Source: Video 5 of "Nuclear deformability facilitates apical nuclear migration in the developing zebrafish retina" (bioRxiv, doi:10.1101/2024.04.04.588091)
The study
The authors overexpress the nuclear envelope protein Lamin A in the developing zebrafish retina, a densely packed neuroepithelium of elongated cells, and ask whether nuclear properties affect nuclear and cell behaviour before division.

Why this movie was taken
To follow cell shape and nuclear position in control cells transplanted at the blastula stage into control or Lamin A overexpressing hosts. Transplanted cells carry Ras-GFP (grey, plasma membrane) and H2B-RFP (cyan, nuclei). Control host nuclei are also cyan; Lamin A overexpressing host cells are not visible. A red dot marks the followed nucleus. Retinas are filmed live by light sheet microscopy at about 26-36 h post-fertilization, 1 min apart; scale bar 10 µm. The file opens with a title card, 'Control transplanted into Control'. The caption also covers the Lamin A host; that part probably follows in sequence, but this is not certain, nor is which part the last frame (44 min) belongs to. Apical and basal ends are not labelled in the frames seen.

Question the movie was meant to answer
How do the followed cell's shape and nuclear position change over time, and does the host environment make any difference?

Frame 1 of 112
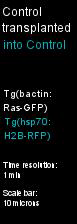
The zebrafish retinal neuroepithelium at this stage is a single layer of thin, elongated progenitors, each spanning from the apical surface to the basal lamina. Nuclei are wider than much of the cell that holds them, so they pack at staggered depths and each cell bulges around its own. From other work, these nuclei drift with little net direction for most of the cell cycle, probably pushed partly by neighbours, then in G2 move quickly and actively to the apical surface, driven mainly by actin in the retina. There the cell rounds and divides, which keeps mitosis orderly and the tissue intact.

The transplant separates a cell's own machinery from its surroundings. A control progenitor carries Ras-GFP on its membrane, outlining its shape, and H2B-RFP on its chromatin, reporting nuclear position and, later, condensation. Lamin A generally stiffens nuclei, so a host overexpressing it could offer less deformable neighbours to squeeze past; the control host supplies the baseline.

No cell is visible yet: this title card only identifies the control-into-control condition, its two reporters and the 1 min sampling, fast enough to resolve a G2 migration lasting minutes. The starting shape, nuclear depth and cell-cycle phase therefore remain unknown.

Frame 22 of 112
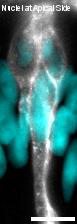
Two broad control cells now sit side by side at the apical surface, and the on-screen label, "Nuclei at Apical Side", sets the clock's zero at nuclear arrival there. The clip therefore probably starts in the wait between arrival and mitotic rounding, and the apical pair fits that label better than the deeper nucleus. Ras-GFP outlines both cells as wide bodies, about 6-7 µm across on the left, that taper basally and are not yet round. Their H2B-RFP is faint and patchy, which could be chromatin beginning to condense or nuclei partly out of the plane. Recent daughters could look similar, because no earlier frame shows how the pair arose.

The deeper nucleus is about four times as long as wide, aligned with the apicobasal axis, with its tip wedged between the apical cells. Its cell appears to bulge around it and narrow basally into a process, as expected in this epithelium. Neighbouring host nuclei are similarly elongated and staggered, so packing probably squeezes them. With no red dot here, which nucleus is being followed remains unclear.

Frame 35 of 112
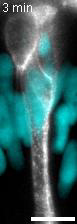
The left apical cell is rounding, probably for mitosis. By 3 min Ras-GFP shows its body higher and wider, and the broad basal taper has closed to a point above a thin neck, with a bright boundary against its partner. This shape change takes about 2 min, beginning within 3 min of the arrival label. Its H2B-RFP has disappeared, most likely because the chromatin left the imaging plane, so condensation is not seen and part of the outline change could reflect depth. Its partner keeps a tapered outline and a small, compact patch elongated along the apicobasal axis.

The deeper nucleus lies roughly 2 µm more apically at both ends. About half of that is shared by the host nuclei around it, so this is mostly a shift of the tissue and not a G2 migration.

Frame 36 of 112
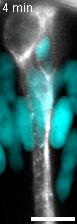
The left apical cell completes most of its rounding in this minute. Its Ras-GFP outline becomes nearly circular, about 8 µm wide, and its pointed base rises roughly 2 µm, with Ras-GFP gathering brightly where the collapsed taper meets its neighbours; part of that rise is shared by the bundle. At 4 min after the arrival label, mitotic rounding is the likeliest reading. Its H2B-RFP is still out of plane, so chromosomes cannot confirm it.

The right apical cell does not round. Its compact H2B-RFP patch shifts basally by less than 1 µm at nearly constant brightness, too little to call a nucleus leaving the surface. Beneath it, Ras-GFP membranes converge into a Y and continue basally as one bright border, probably where this cell narrows into a process pressed against the deeper cell.

The deeper nucleus stays below the pair, while its basal part narrows and fades, probably leaving focus. A host nucleus beside it brightens and looks more compact, probably also from a shift in depth.

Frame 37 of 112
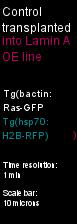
The experiment now turns to control progenitors surrounded by Lamin A-overexpressing host cells. Their own nuclei should keep normal deformability, so an altered path or shape would point to the tissue around them, most simply to stiffer neighbouring nuclei that yield less as a nucleus squeezes past. The host cells will be unseen, so dark space beside a donor will be crowded tissue rather than empty room. Because H2B-RFP is driven by the heat-shock promoter hsp70, its brightness can also vary with induction.

This card shows no cell behaviour. The control-host clip stopped at 4 min on its clock, once one apical cell had rounded. It therefore gives a baseline for the wait between apical arrival and rounding, though it rests on a single cell whose chromatin was not seen condensing.

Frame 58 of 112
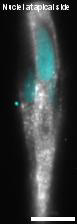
In the Lamin A host, a small bundle of control progenitors is in interphase, and the same label, "Nuclei at apical side", sets time zero at nuclear arrival. The most prominent nucleus is smooth and elongated, about 12 µm by 4 µm, but its tip is still roughly 5 µm below the visible apical end of its cell, so "at the apical side" does not mean touching the surface. Its even H2B-RFP shows no chromatin condensation, and its cell has not rounded, so it is not visibly in mitosis. The label suggests a G2 nucleus after its apical run, but H2B-RFP alone cannot report phase.

This nucleus nearly fills its cell, and the Ras-GFP outline bulges around it. Two dimmer nuclei lie more basally on either side, in the staggered packing expected here. Below them, the donor cells taper together into a narrow basal bundle, its grainy Ras-GFP probably overlapping membranes and internal vesicles.

The dark flanks presumably hold unlabelled host cells. Squeezing by them could explain the slender shape, but control-host nuclei were elongated too, so no host effect on shape is shown.

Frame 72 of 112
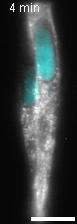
The leading control nucleus waits near the apical surface for these 4 min without rounding. Its basal end wobbles by up to about 1 µm between minutes but returns to within half a micrometre of its start, and it keeps its long, slender shape, so there is no directed migration in either direction. In other work, G2 runs in this retina carry a nucleus 30-70% of the epithelium's depth in about 14 min (PMC2791877), several micrometres in 4 min. With the label placing arrival at time zero, this is probably a nucleus resting after such a run, which was not filmed. H2B-RFP remains smooth and the cell has not rounded, so mitosis has not visibly begun.

The left neighbouring nucleus also stays basal to it, keeping the staggered packing. The faint right-hand nucleus has gone, most likely out of the focal plane. Meanwhile the grainy Ras-GFP below the nuclei rearranges between time points, which could be vesicle traffic or membrane folding, while the basal taper persists.

At the same 4 min on its clock, a cell in the control host had already rounded. That is a first hint of a longer wait here, but it compares single cells.

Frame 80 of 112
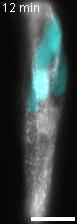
The leading control nucleus wavers near the apical surface, then shifts roughly 2 µm apically between 9 and 11 min, after its tip had slipped slightly basally. The left neighbour's visible basal end creeps about 2 µm the other way over 4-11 min. These opposite shifts argue against drift of the whole sample. They fit nuclei jostling past one another in a crowded epithelium, although depth changes could contribute, and the leading nucleus's step is too brief to establish directed migration. The right-hand nucleus gradually reappears, supporting its earlier loss from focus.

At 12 min all the H2B-RFP sits about 3 µm more apical, and slightly to one side, relative to the Ras-GFP, so chromatin appears to cross its own cell's membrane. The Ras-GFP outline of the leading cell is almost unchanged, so the two signals were most likely recorded out of register and the nuclei did not leap. The very bright, compact patch is where H2B-RFP falls over the bright Ras-GFP wedge; the H2B-RFP itself is no stronger there than in the rest of the nucleus, so it is not condensation. Nuclear positions in this minute cannot be trusted.

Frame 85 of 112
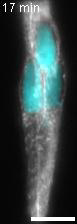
The control progenitors stay in interphase and re-pack their nuclei. At 13 min H2B-RFP fits inside the Ras-GFP outlines again and the bright patch is gone, as expected if it was only overlap. Three smooth nuclei are arranged as one apical to a flanking pair. The apical cell's outline is continuous with that at 11 min and its nucleus's base lies at the same depth, so it is probably still the leading nucleus, now roughly 3 µm shorter and somewhat wider. That suggests the nucleus deforms or tilts, and leaves a chromatin-free pocket above it.

From 13 to 17 min the nucleus's tip advances about 2 µm into that pocket while its base hardly moves, so it lengthens again, suggesting deformation more than transport. Beneath it, Ras-GFP forms a narrowing wedge that continues basally as a bright membrane line between the pair, probably where its cell thins to a process squeezed by its neighbours. The left nucleus's tip rises about 3 µm and its base 1 µm, while the right nucleus's base rises about 1 µm, narrowing the wedge.

Such small, partly shared apical shifts could include tissue drift and are not a clear migration.

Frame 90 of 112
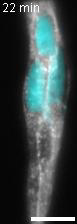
The most apical control nucleus is now being carried closer to the apical surface, rather than merely stretching. Between 13 and 17 min its tip led. Now its basal end catches up, with base and tip each rising roughly 2-3 µm, most of it after 19 min. The left neighbour sinks slightly and then returns to its starting depth, so tissue drift explains this shift less well.

At 22 min the nucleus has pulled clear of the left neighbour, and a chromatin-free gap crossed by Ras-GFP has opened beneath it. The right neighbour's visible tip extends about 3 µm apically alongside, while its base barely moves, probably filling the released space, though depth could contribute.

Because time zero was labelled as arrival, this looks like a late final step closing the remaining distance, perhaps with actin pushing from behind; passive squeezing by neighbours remains possible. H2B-RFP is smooth and the cell still slender more than 20 min after that label, so mitosis has not visibly begun. The Lamin A host at least permits this advance.

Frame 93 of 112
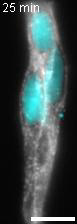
The left neighbouring nucleus is now displaced basally while the most apical nucleus edges closer to the surface, so control progenitors in the same bundle are sorting to different depths. The left nucleus sinks about 3 µm, nearly all of it between 23 and 25 min, and its cell's bulge travels with it. The right nucleus's base holds its depth, so drift of the whole sample cannot explain this. Crowding that pushes a nucleus basally is a likely cause, since basalward motion here is thought to be largely passive (PMC7538155), but the force is not visible.

The apical nucleus gains only about 1 µm, mainly in the last minute, becoming slightly broader. The chromatin-free gap below it widens from about 1 to 5 µm and fills with grainy Ras-GFP, mostly because the left nucleus retreats. This halting advance is unlike the persistent runs described for G2, and fits small adjustments by a nucleus already close to the surface. H2B-RFP remains uncondensed and the cell has not rounded, so mitosis has not visibly begun.

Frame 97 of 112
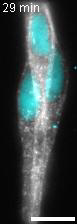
The most apical control nucleus waits just below the surface. From 25 to 29 min it slips back by a little under 1 µm, tip and base together and with its shape nearly kept. H2B-RFP stays smooth and the cell slender, so mitosis has not visibly begun almost half an hour after the arrival label. A late-G2 pause at the end of the path and slow drift both fit, and H2B-RFP cannot tell them apart.

The left neighbour stops sinking and recovers roughly 1 µm, mostly after 27 min, while the right one shows no lasting shift. Small reversals like these suggest nuclei jostling at a temporary packing balance.

Ras-GFP now resolves the most apical cell better, partly through focus. Its grainy, chromatin-free cytoplasm narrows between the flanking nuclei and probably continues as a basal process about 2-3 µm wide, bounded by two nearly parallel membranes. The cell thus appears to keep its basal extension while its nucleus sits apically.

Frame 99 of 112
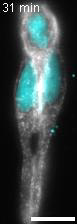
The most apical control progenitor is entering mitosis about 30 min after the arrival label, swelling sideways into a rounded body at the apical surface. Its Ras-GFP outline broadens from about 7 to 9 µm, over half of it between 29 and 30 min. In the same minute its H2B-RFP pulls away from the membrane and shortens by more than 1 µm; by 31 min it is about 8 µm long and uneven, consistent with prophase condensation or early envelope breakdown. No metaphase plate is visible yet. Mitotic rounding elsewhere combines cortical actomyosin tension with osmotic swelling (PMC7423972), and this cell manages it beside Lamin A host cells.

The preceding stall was therefore most likely a late-G2 wait near the surface. In the control host, the rounding cell took no more than 4 min on the same clock.

Below the rounded body, the cell narrows sharply into a neck, where Ras-GFP concentrates as membranes press together, so it probably keeps a basal process. The left neighbour's nucleus rises about 2 µm as this neck thins, probably filling the vacated space. A dark gap among the basal processes at 31 min may hold an unlabelled host cell, or reflect a depth change.

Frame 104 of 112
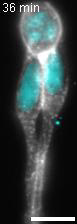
The most apical control progenitor has finished rounding and is now well into early mitosis. Its Ras-GFP outline widens from about 9 to nearly 10 µm, and its tapered base closes into a smooth curve between 32 and 34 min. H2B-RFP changes from an elongated mass about 5 µm wide to a patchy, roughly round area about 7 µm across. Separate clumps fit late prophase or prometaphase chromosomes and strengthen the mitotic reading. No edge-on plate or anaphase separation is visible; a tilted plate is possible, and H2B cannot show whether the envelope has broken down.

Rounding draws the cell's volume apically, so the cytoplasmic neck collapses into a bright Ras-GFP wedge and line. A very thin basal process probably persists there, but neighbouring membranes obscure it. The right nucleus shortens as its base rises about 2 µm, probably yielding to this reshaping; the left rises by about 1.5 µm to 33 min and then returns.

The dark gap basal to them persists, making an unlabelled host cell more plausible than a brief focus change.

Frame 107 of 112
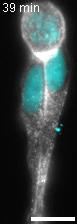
The rounded progenitor stays in early mitosis, probably prometaphase, its chromosomes still unaligned. It keeps its round shape at about 10 µm across, while its patchy H2B-RFP clumps rearrange between minutes and spread through much of the cell. This could be spindle microtubules moving chromosomes toward alignment, although cell rotation or depth could contribute; the dimmer signal at 39 min is not proof of decondensation. No edge-on plate or separating chromosome sets appear.

At the cell's base, the bright Ras-GFP wedge broadens from about 4 to 5 µm or slightly more into a cap, while the line below it thins. This probably reflects membrane gathered from the collapsed neck above a slender basal process, though tightly apposed neighbour membranes would look similar. The two neighbouring nuclei barely shift, by less than 1 µm, and both remain smooth and in interphase.

The dark gap fades at 37 min and then fills with grainy Ras-GFP, so its earlier persistence no longer favours a host cell: that space closed or left the imaging plane.

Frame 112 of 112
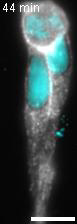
The rounded progenitor remains in mitosis at the apical surface, with its chromosomes still rearranging. Its H2B-RFP is patchy, forms a ring-like mass around a dimmer centre at 43 min, then appears as two unequal patches at 44 min. A prometaphase ring or tilted plate turning would explain this; early anaphase is possible, but one frame without clear elongation or a furrow cannot show it.

The right neighbour's nucleus rises about 3-4 µm, mostly by 41 min, wedging its tip beside the mitotic cell. The mitotic cell's base rises only about 1 µm, so shared drift explains only part of this. It could be G2 migration or passive re-packing; its H2B-RFP stays smooth. The left nucleus shifts apically only in the last minute.

A control cell can therefore reach the surface and round among Lamin A host cells, but it does so about 30 min after the arrival label, against at most 4 min for the rounding cell in the control host. That contrast suggests the surroundings delay mitotic entry, but it is one cell each, and division is not seen.

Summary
Retinal progenitors span a crowded epithelium, staggering nuclei wider than much of each cell. Other work shows persistent apical runs in G2 within otherwise random nuclear motion (PMC2791877); at the surface, cells round and divide. Each clip starts its clock at a label placing nuclei at the apical side.

In the control host, two broad apical cells sit above an elongated nucleus. One rounds between 1 and 4 min, its basal taper collapsing to a bright Ras-GFP point. Its chromatin leaves the plane, so mitosis is inferred.

In the Lamin A host (0-44 min), a few control progenitors taper into a narrow basal bundle. Their most apical nucleus is slender at 0 min, its tip about 5 µm below the cell's apical end. It wavers, shortens and lengthens, and advances haltingly until 25 min, then slips back slightly by 29 min. At 12 min H2B-RFP and Ras-GFP are out of register, but the cell outline stays continuous, so this is probably the same nucleus throughout. Around 30 min the cell swells and H2B-RFP turns uneven, the onset of mitosis. Rounding finishes by about 36 min, collapsing the cytoplasmic neck. Chromosomes rearrange until 44 min, probably in prometaphase, without visible division. Neighbouring nuclei remain smooth and shift around the rounding cell.

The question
Partly answered. Among Lamin A-overexpressing host cells, a control progenitor goes from slender, with its nucleus near the surface, to a rounded mitotic cell about 10 µm across (frames 58, 85, 97, 99, 104 and 112). This host neither blocks apical arrival nor prevents rounding here.

The hosts differ in timing: rounding is complete within 4 min of the label in the control host (frames 22-36), but begins only at about 30 min in the Lamin A host (frames 97-99). The paper's companion movie points the same way: PCNA-GFP spreads from the nucleus, marking envelope breakdown, at about 5 min in a control host and 33-34 min in a Lamin A host. This suggests the surroundings delay mitotic entry. It remains a contrast between single cells. The red dot is not visible, so the followed cells are inferred. The Lamin A-host nucleus was also still creeping apically until 25 min, so part of the apparent wait may be a slow final approach. The movie does not show whether stiffer neighbours cause it.

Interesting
1. The cell rounds about 5 min after its nucleus reaches its most apical position (25 min), though the label put arrival 25 min earlier. Mitotic entry may depend on reaching the last few micrometres, or the timing may be coincidence. Low confidence from one cell. Aligning many cells by distance to the surface, with a cyclin B or Cdk1 reporter, would test it.

2. As the cell rounds (31-39 min), its neck collapses and Ras-GFP gathers at its base into a bright cap; the control-host cell forms a similar bright point. This could be membrane folded above a persisting thin basal process, or tightly apposed neighbours. The cap is clear; its origin is uncertain. Mosaic single-cell membrane labelling in 3D would distinguish them.

3. The right neighbour's nucleus rises about 3-4 µm beside the mitotic cell, mostly by 41 min, and the left one sank about 3 µm at 23-25 min as the apical one edged up. Nuclei may exchange space passively, or the right cell may be starting its own G2 migration. Moderate confidence in the movements, low in the cause. A PCNA reporter would show phase; blocking rounding in the mitotic cell alone would test the coupling.

